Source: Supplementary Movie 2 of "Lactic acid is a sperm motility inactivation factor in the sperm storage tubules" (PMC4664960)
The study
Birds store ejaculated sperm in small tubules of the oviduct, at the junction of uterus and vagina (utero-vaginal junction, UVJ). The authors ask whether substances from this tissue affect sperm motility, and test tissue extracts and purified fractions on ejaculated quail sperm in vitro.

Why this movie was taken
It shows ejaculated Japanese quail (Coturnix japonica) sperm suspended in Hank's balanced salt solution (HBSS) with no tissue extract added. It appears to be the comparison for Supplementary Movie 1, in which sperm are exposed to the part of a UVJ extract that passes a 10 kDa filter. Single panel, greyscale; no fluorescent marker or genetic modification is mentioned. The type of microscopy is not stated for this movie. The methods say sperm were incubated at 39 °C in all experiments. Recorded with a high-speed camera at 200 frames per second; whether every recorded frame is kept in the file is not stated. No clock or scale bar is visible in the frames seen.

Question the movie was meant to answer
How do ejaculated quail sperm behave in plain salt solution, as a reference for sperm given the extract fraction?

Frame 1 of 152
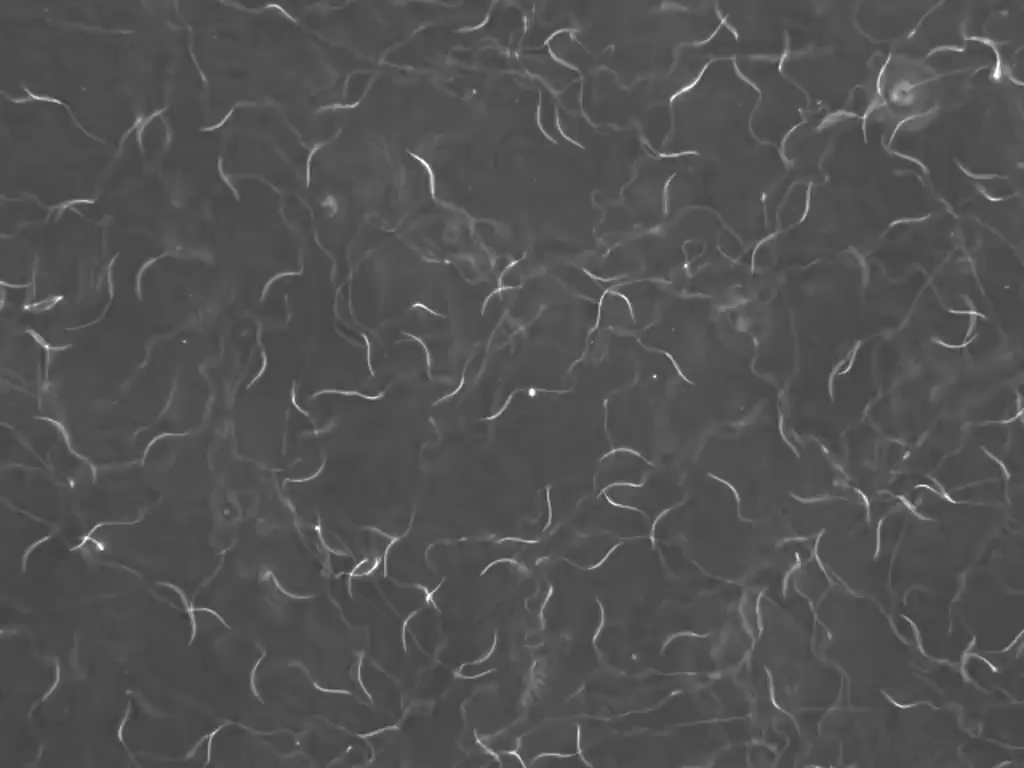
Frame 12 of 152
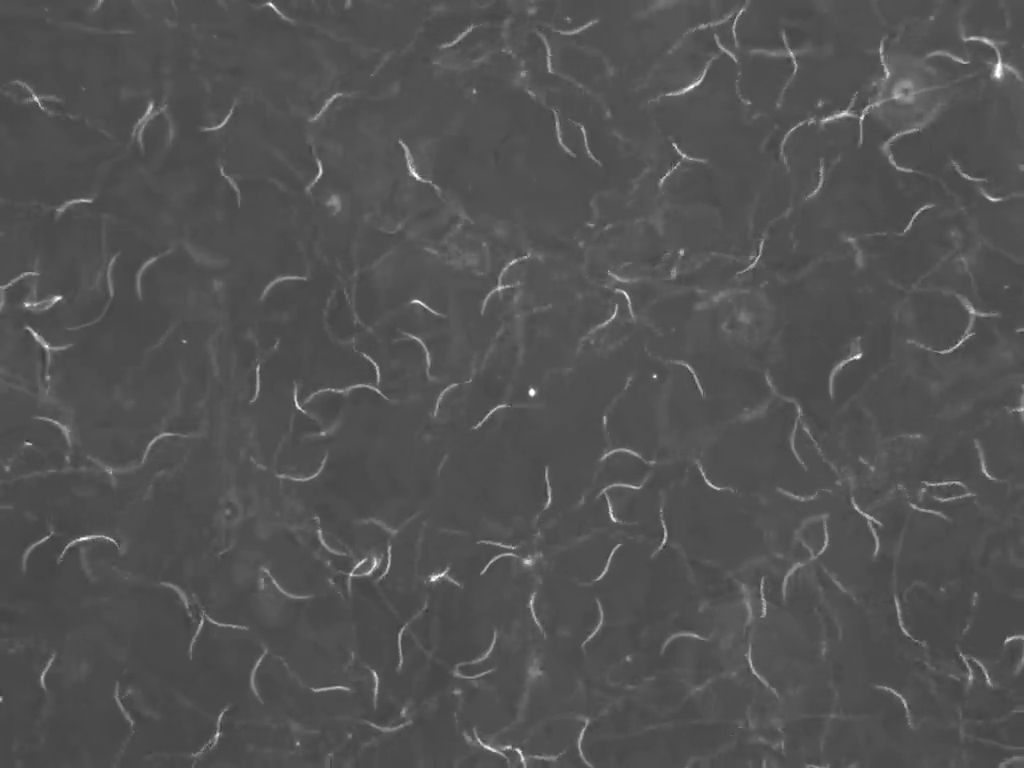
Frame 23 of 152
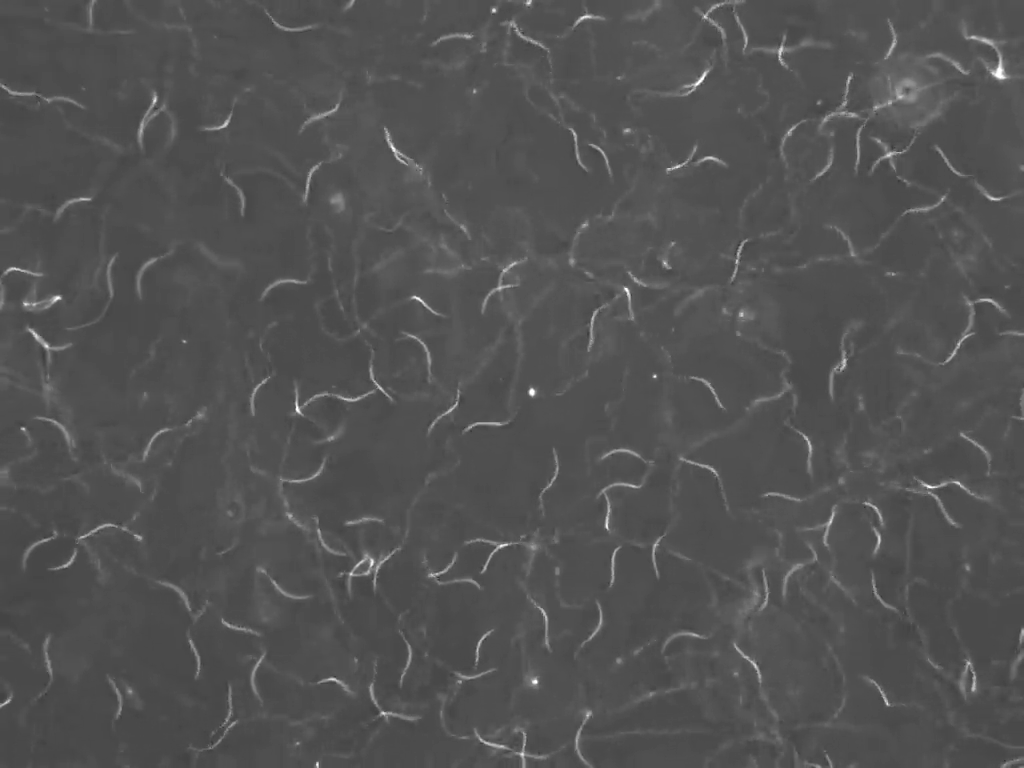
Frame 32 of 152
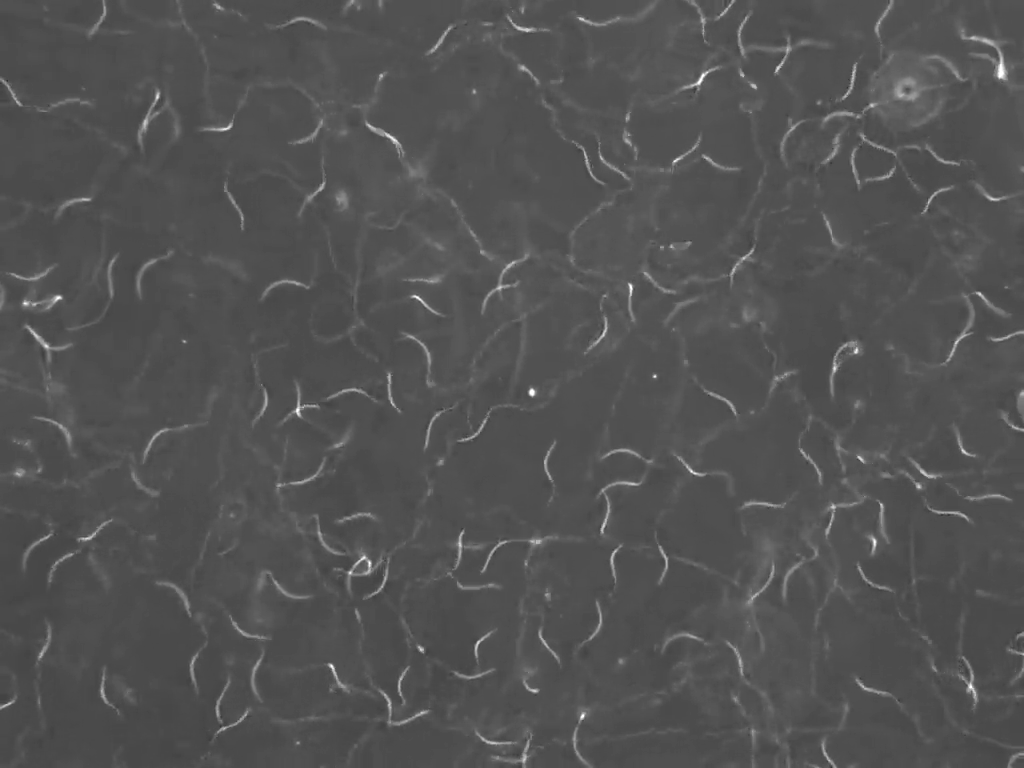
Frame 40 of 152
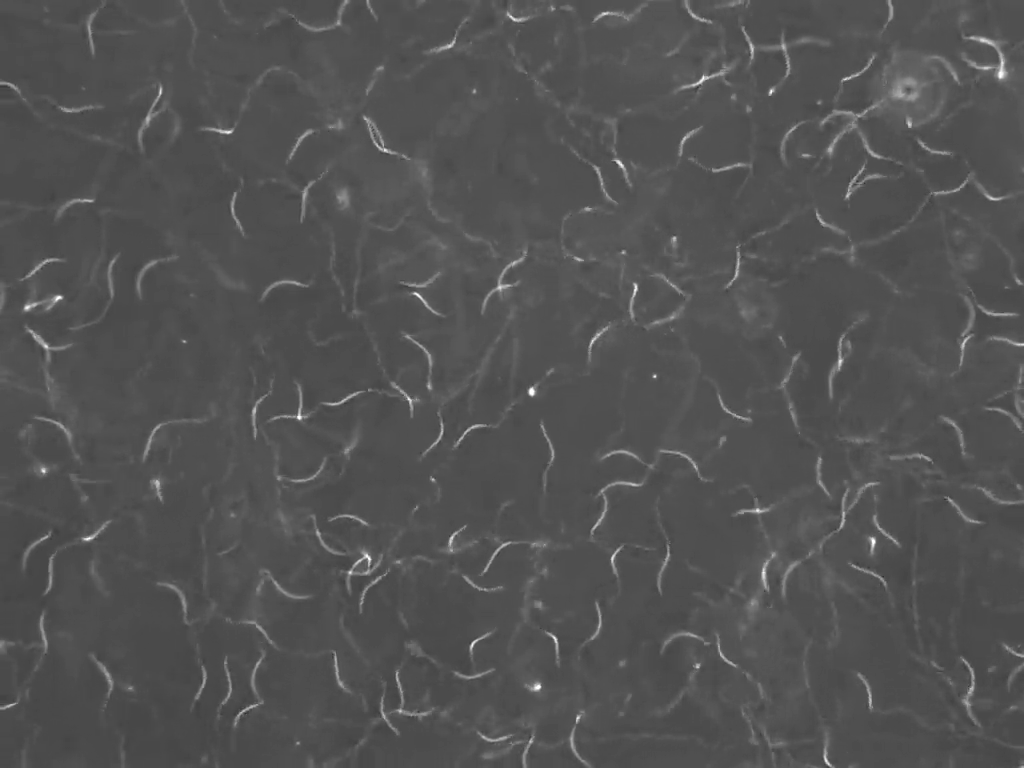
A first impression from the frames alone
Curve reversals run mostly front to rear, suggesting a slightly helical quail head that rolls in one fixed direction. Seen: swimming heads pass C to S to opposite C at nearly constant length, and in nearly all those followed the new curve appears first at the front. A planar arc that only rolled would pass through a straight line, not an S. Established: conspicuously corkscrew heads belong to songbird sperm, whereas quail and fowl heads are usually described as smooth curved cylinders. Inference: a weak helix with one handedness and one roll direction would give this order and could add some corkscrew thrust. Bends passing along a flexible front end would look similar.

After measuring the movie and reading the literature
Quail sperm heads roll like weak, stiff corkscrews
In 97 of 97 measured swimming quail sperm in one movie, the curve of the head travels from front to rear, which fits a stiff, slightly corkscrew-shaped head rolling one way, although its depth and stiffness while swimming were not measured.

What is missing comes first. The movies hold no depth information and the paper has no close view of fixed heads, so the three-dimensional head shape, its handedness and its stiffness during free swimming could not be tested.

A sperm that rolls as it swims shows its head from every side. A flat arc would flatten to a line and reappear mirrored. A piece of a screw would look as if a curve ran along it. The first reader saw curves running from front to rear and suspected a screw.

The movement is real. I tracked heads, set the front by travel direction, and measured curvature along each head. By phase, the front led in 97 of 97 swimmers, about 177 degrees per head length, with a period near 16 frames. By a simpler lag test 92 of 97 agreed and five were ambiguous. The wave ran almost four times faster than the cell, so the head was not just following its path. Ten of ten heads oscillating in place showed the same order, and so did one slowly rolling head in Supplementary Movie 1.

A rigid flat arc is excluded, since it can never look like an S. The serious rival is a flexible head. Against it, some heads stuck to the glass kept their shape while their tails swung, and many motionless heads in Movie 1 held S shapes with straight tails. But the steady heads were picked for being steady: 17 of 29 slow tracks were, 12 were not. Stiffness is therefore shown only for some attached heads.

Two results point to left-right asymmetry. Fifteen of 15 stuck heads with a clear tail end curved to the same side; of three unclear ones, one curved the other way. Brightness followed the sign of the curve alike in 82 of 97 swimmers, 15 differing. The timing of that signal does not fit simple defocus. Movie 1 rest shapes show no bias, 11 against 9.

I favour a stiff, weakly helical head rolling one way, at about 75%, with a flexible head at about 18%. Seen: wave order, steady attached heads, asymmetry. Inferred: the helix, and stiffness in free swimmers. Untested: handedness and thrust.

The source paper uses these movies only to show suppressed motility, and Figures 1 and 4 and Supplementary Fig. S4 do not address the point. The nearest paper I opened concerns one-way rolling in human sperm. From memory, one-way rolling in quail was already reported in 1999; I could not open that paper. This is probably a mild new case of a known kind. Confocal or electron microscopy of heads would decide it.

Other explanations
1. Rigid planar arc rolling: excluded by S forms and phase gradient, <2%.
2. Flexible head or front end carrying bending waves, perhaps with rolling: about 18%. For: same projected kinematics; 12 of 29 slow heads change curvature; stiffness of free heads unmeasured. Against: steady stuck heads beside swinging tails; static S shapes in Movie 1; a head shaken passively at the neck should send waves to its tip (inference); a purely planar bend gives no mirror-odd signal, though a chiral 3D bend could.
3. Head following its path: against, wave about 3.6 times faster than swimming, <2%.
4. Start of tail counted as head: may add curvature at the rear; phase is near linear over the middle 70%, about 3%.
5. Wrong front or tracking artefact: median alignment 0.95, <1%.

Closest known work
Nearest opened: PMC10729817 (passages only): human sperm rotate in a conserved direction, with head rotation tied to a helical beat. Same: one-way rolling. Differs: human, flat non-helical head; passages found do not discuss birds. Left as new: a travelling head curve in quail and the stiff weakly helical head it suggests.
Abstract only: PMC11856307, elasmobranch sperm with helical heads, a much stronger helix; PMC5308837, chiral cell shape in trypanosome swimming.
From memory, not opened and not found in searches: Vernon and Woolley 1999 (Cell Motil Cytoskeleton), said to report that fowl, quail and pigeon sperm roll continuously, clockwise seen from ahead. If right, one-way roll in quail is already known, and a rearward head wave would imply a left-handed head. A lead, not a test. Helical heads in songbirds are established knowledge.

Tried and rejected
Rest shapes in Movie 1 as a handedness test: 11 of one S form and 9 of the other, no bias. Tail-beat frequency at stuck heads: spectra dominated by slow change or inconsistent peaks, unusable, so roll was not compared with beat. Path turning: 62 left, 35 right, small median 0.17 deg/frame, not relied on. Brightness quadrature: small and changing sign along the head, so the simple defocus model is not confirmed. Contour versus end-to-end length: not run, since for about half a wavelength helix and planar bend predict nearly the same. Tail-end assignment for stuck heads used local motion; passing sperm or the image edge may affect some (tracks 169, 180).

